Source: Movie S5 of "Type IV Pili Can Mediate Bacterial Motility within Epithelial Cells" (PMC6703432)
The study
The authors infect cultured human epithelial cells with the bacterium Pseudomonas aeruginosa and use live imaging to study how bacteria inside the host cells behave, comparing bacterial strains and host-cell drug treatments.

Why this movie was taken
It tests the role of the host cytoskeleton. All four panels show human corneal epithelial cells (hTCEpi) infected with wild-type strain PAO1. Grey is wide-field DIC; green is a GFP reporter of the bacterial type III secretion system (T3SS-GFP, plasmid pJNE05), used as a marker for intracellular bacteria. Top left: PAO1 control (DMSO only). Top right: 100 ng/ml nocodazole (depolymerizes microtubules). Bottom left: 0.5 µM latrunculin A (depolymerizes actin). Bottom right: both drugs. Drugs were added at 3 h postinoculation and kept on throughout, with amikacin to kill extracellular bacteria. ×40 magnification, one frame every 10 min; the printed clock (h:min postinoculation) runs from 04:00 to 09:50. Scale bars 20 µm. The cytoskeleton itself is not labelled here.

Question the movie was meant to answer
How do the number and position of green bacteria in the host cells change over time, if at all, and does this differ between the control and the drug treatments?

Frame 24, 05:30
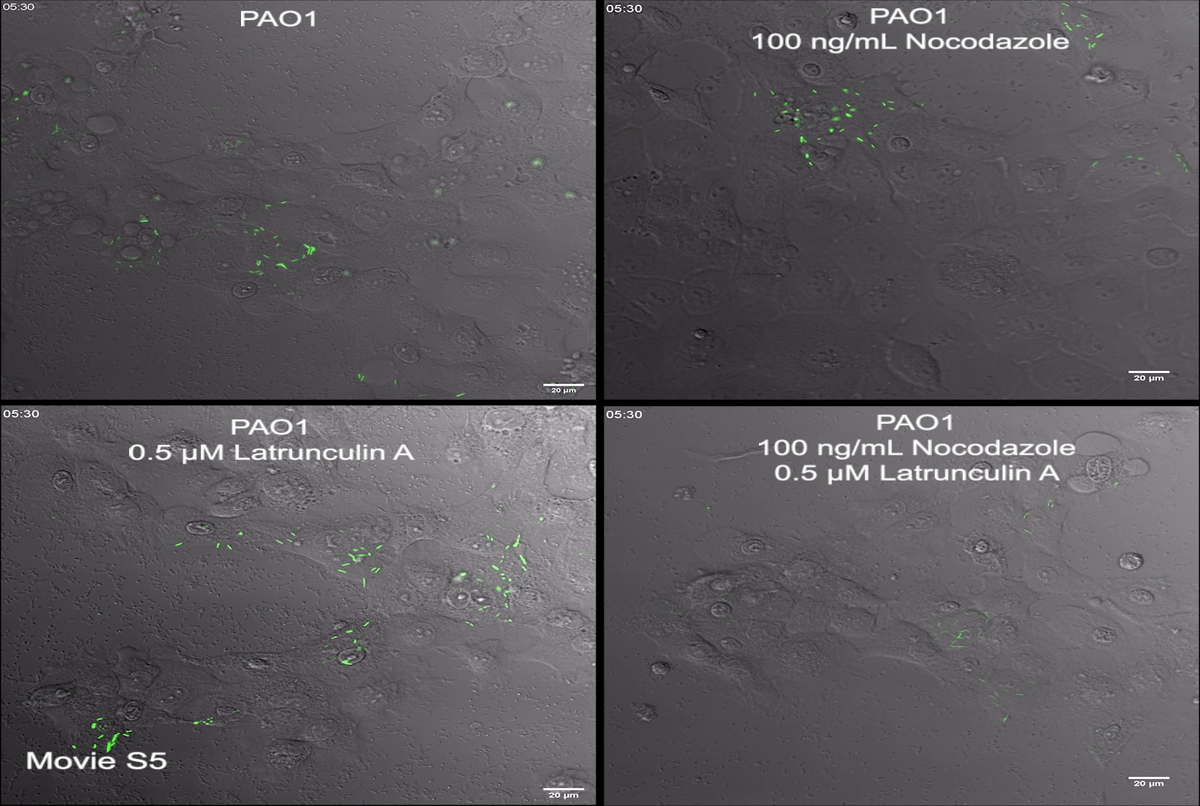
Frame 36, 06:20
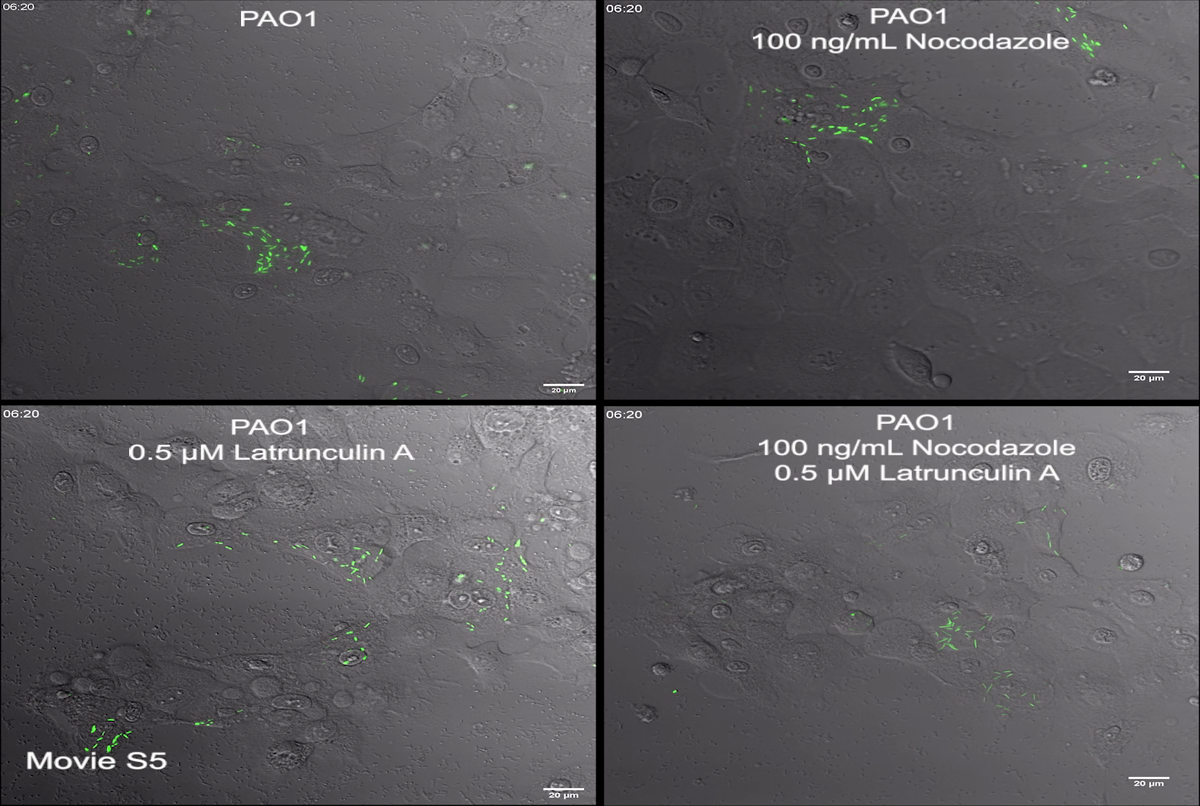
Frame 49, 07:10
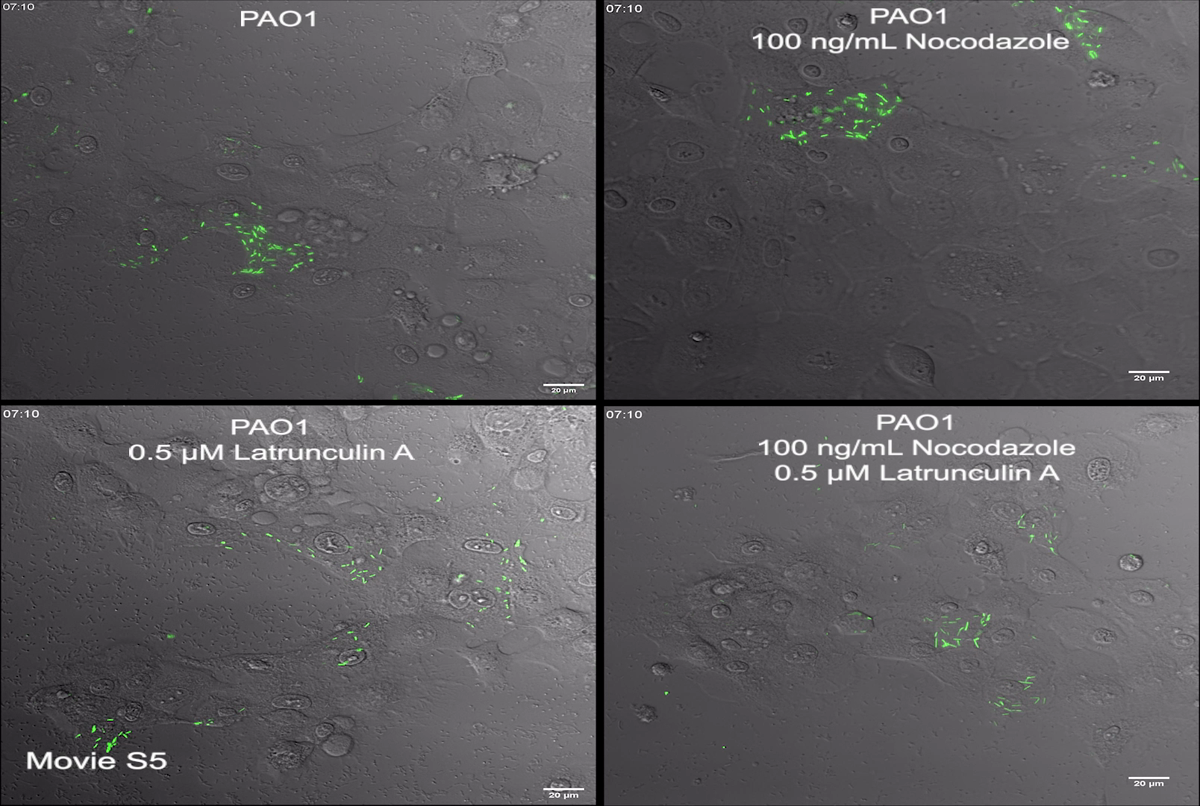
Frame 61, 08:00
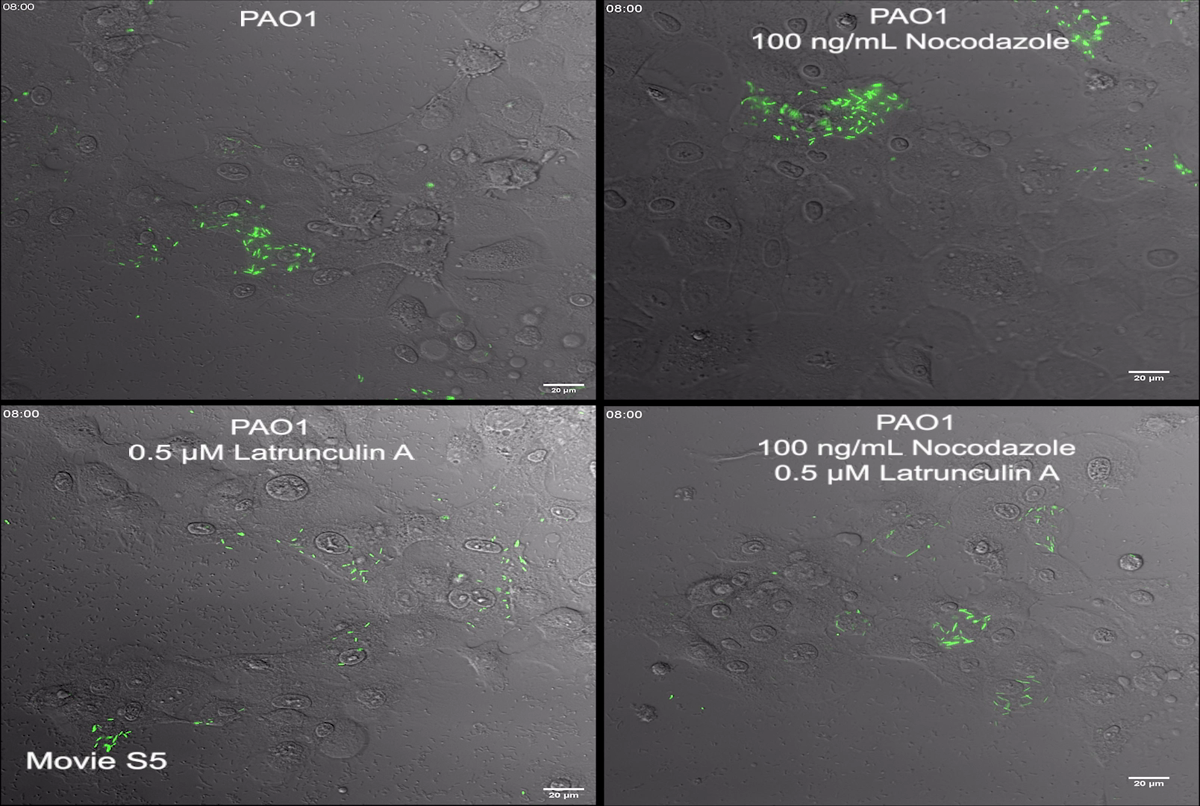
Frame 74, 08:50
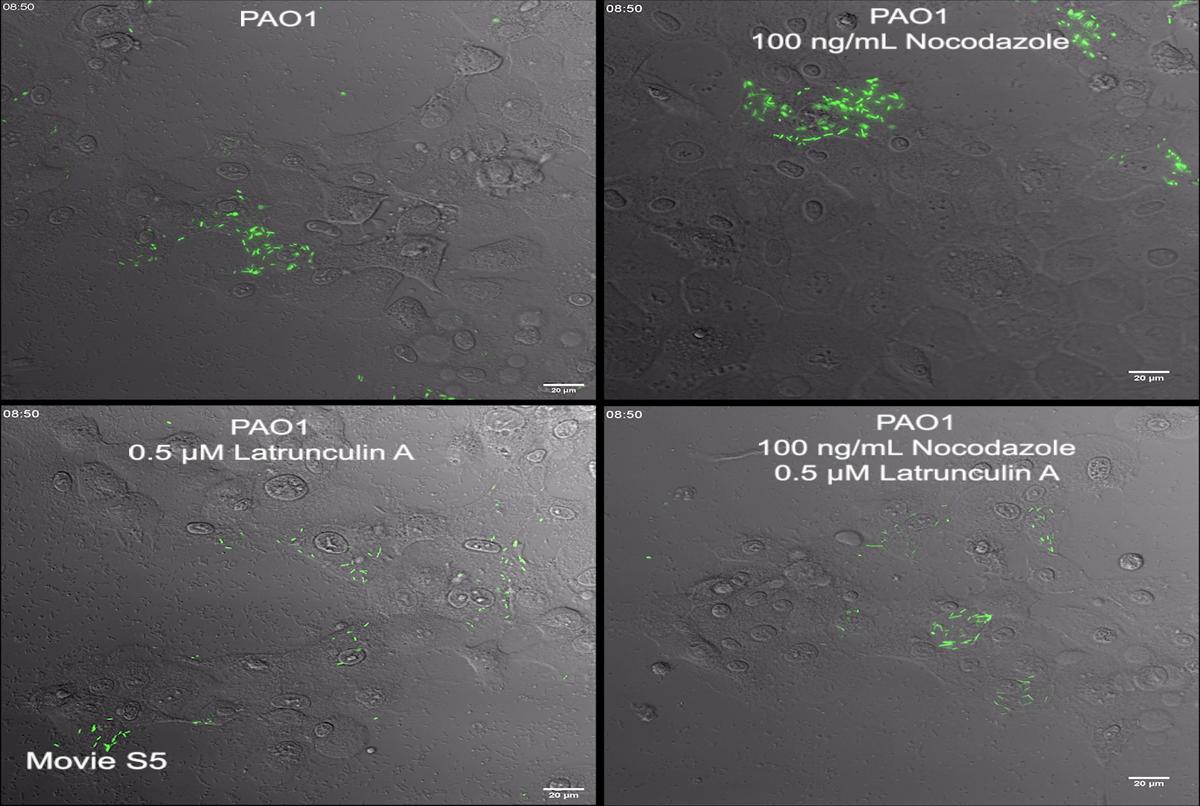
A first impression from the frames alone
Host injury does not track visible bacterial load. Seen: control cells retract, trail a beaded process or bleb while showing at most a dim round spot, and reporter-negative nocodazole neighbours gain dark-rimmed nuclei; the most heavily loaded nocodazole cell stays spread with no obvious blebs. Inference: injury may come from toxin injected earlier from outside, from unlit bacteria, or the loaded cell may be a permissive host in which bacteria restrain or block death signalling. Survival bias is also possible: only hosts that stay alive can accumulate many bacteria.

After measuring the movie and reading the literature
Injured cells include ones with no glow
Some host cells with no glowing bacteria look injured while the fullest cell stays spread and its bacteria multiply for about four hours, but that cell then swells too, and one movie with no death dye cannot show whether load and injury are unrelated.

What this movie cannot show comes first. To say that injury is unrelated to bacterial load one must count injured and intact cells at each load, with a death dye and a label for every bacterium. There is neither here, and my texture score was too noisy for a full count. What follows are examples, not a rate.

Some cells without visible bacteria do look injured. At least two control cells with a dim spot or no reporter contract and bleb. Among nine unlit nocodazole nuclei chosen because they were rimmed, six sharpened clearly, four of them at well-resolved times, while five of five flat nuclei in the same field changed little and drift was negligible. One loaded nocodazole cell at the right edge looks little changed to the end.

The central example is weaker than described. The most loaded nocodazole cell bulges at 07:50-08:00, flattens by 08:10, and its green area, having risen from 81 to about 2,200 px, levels off. A loaded control cell balloons at 05:30-05:40, and loaded latrunculin cells have rimmed nuclei.

Ten of 12 loaded regions reach bacterial arrest and two, both under nocodazole, do not; nine end well below their maximum. Swelling was seen with the end of growth in only two of 12. Load and arrest time were not significantly related (rho 0.46, p 0.13). Two cells count against a simple sequence: green area went on rising after nuclear rimming in one and after ballooning in another. In other movies five of eight usable lit regions rise, level and fall; two are ambiguous and one was at its maximum at the end.

My best reading, at about 60%, is that the reporter hides T3SS-off bacteria and earlier injection, and that hosts surviving longest accumulate most bacteria. Leakage, drug entry and dark bacteria are inferred. Active protection by ExoS is compatible with this. Selection from a small sample remains possible.

The support for these mechanisms comes from print, not from this movie. The source paper reports PI-negative cells with much replication, and Figure 1C shows a PI-positive nucleus without green near a packed PI-negative cell. PMC8853526 measured load and death together and tied the end of replication to membrane failure and amikacin. PMC10597407 notes the reporter's blindness and bystander death; PMC9765609 shows vacuolar bacteria can kill. What is left as new is only the same contrast under nocodazole in one field, so I score it low.

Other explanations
1) ExoS from intracellular bacteria actively protects the loaded host (about 50% as a contributor; compatible with the best reading). For: shown with mutants and PI in PMC8853526; the right-edge nocodazole cell looks intact to the end. Against: no mutant here; the main loaded cell swells anyway. 
2) Soluble factor from infected neighbours (about 10%). For: injured cells lie among infected ones. Against: filtered medium from effector-null-infected cells did not raise death; wild-type medium was not what that test used. 
3) Drug, light or culture stress (about 15-20% as contributor). For: no uninfected time-lapse among the movies; 11 of 11 unlit and 3 of 3 lit control nuclei all gained contrast. Against: the paper's uninfected cells in Fig 1C stay PI-negative at 9 h, in a different field. 
4) Focus, drift or display artefact (under 5% for the whole effect). Against: 5 of 5 flat nuclei change little in the same panel, and steps occur at different times. A slow panel-wide contrast gain is possible, because those flat nuclei also rose slightly. 
5) No real uncoupling, only small-sample selection (about 25%): a full count might show that load does predict death. Not tested. 
6) Dim round spots as bacteria or debris: cannot tell; whitish, single and fading.

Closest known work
Nearest: PMC8853526 (PLoS Pathog 2022; opened). Same laboratory, corneal cells, PAO1, pJNE05 reporter and amikacin; adds PI over 20 h and mutants. Same: load depends on host survival, ExoS delays death, leakage exposes bacteria to amikacin. Differs: no cytoskeletal drugs. PMC10597407 (mSphere 2023; opened): reporter misses T3SS-negative bacteria, some bystander cells are killed, CASP4 loss prolongs survival and raises load. PMC9765609 (mBio 2022; opened): T3SS-off vacuolar bacteria can drive host death. PMC12339937 (Nat Commun 2025; opened): extracellular bacteria act on host cells through T3SS. PMC5097160 (Salmonella, Nat Commun 2016; abstract only): growth inhibition precedes host death. Left as new: only that the contrast is also visible under nocodazole, in one field.

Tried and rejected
Drift as cause of sharp nuclei (3 px or less). Load as predictor of arrest time: weak, not significant. Time to 95% of maximum as proof of a plateau: rejected, since every series must reach it; replaced by arrest threshold (10 of 12) and final/maximum area (9 of 12 at 0.68 or less). A DIC injury score for all cells: too noisy; in the control it rose in lit and unlit nuclei alike. S1 'unlit' region: filled with neighbouring green, discarded. S1 bright cell and S4 left cell as evidence of arrest: ambiguous, cells filled with green.

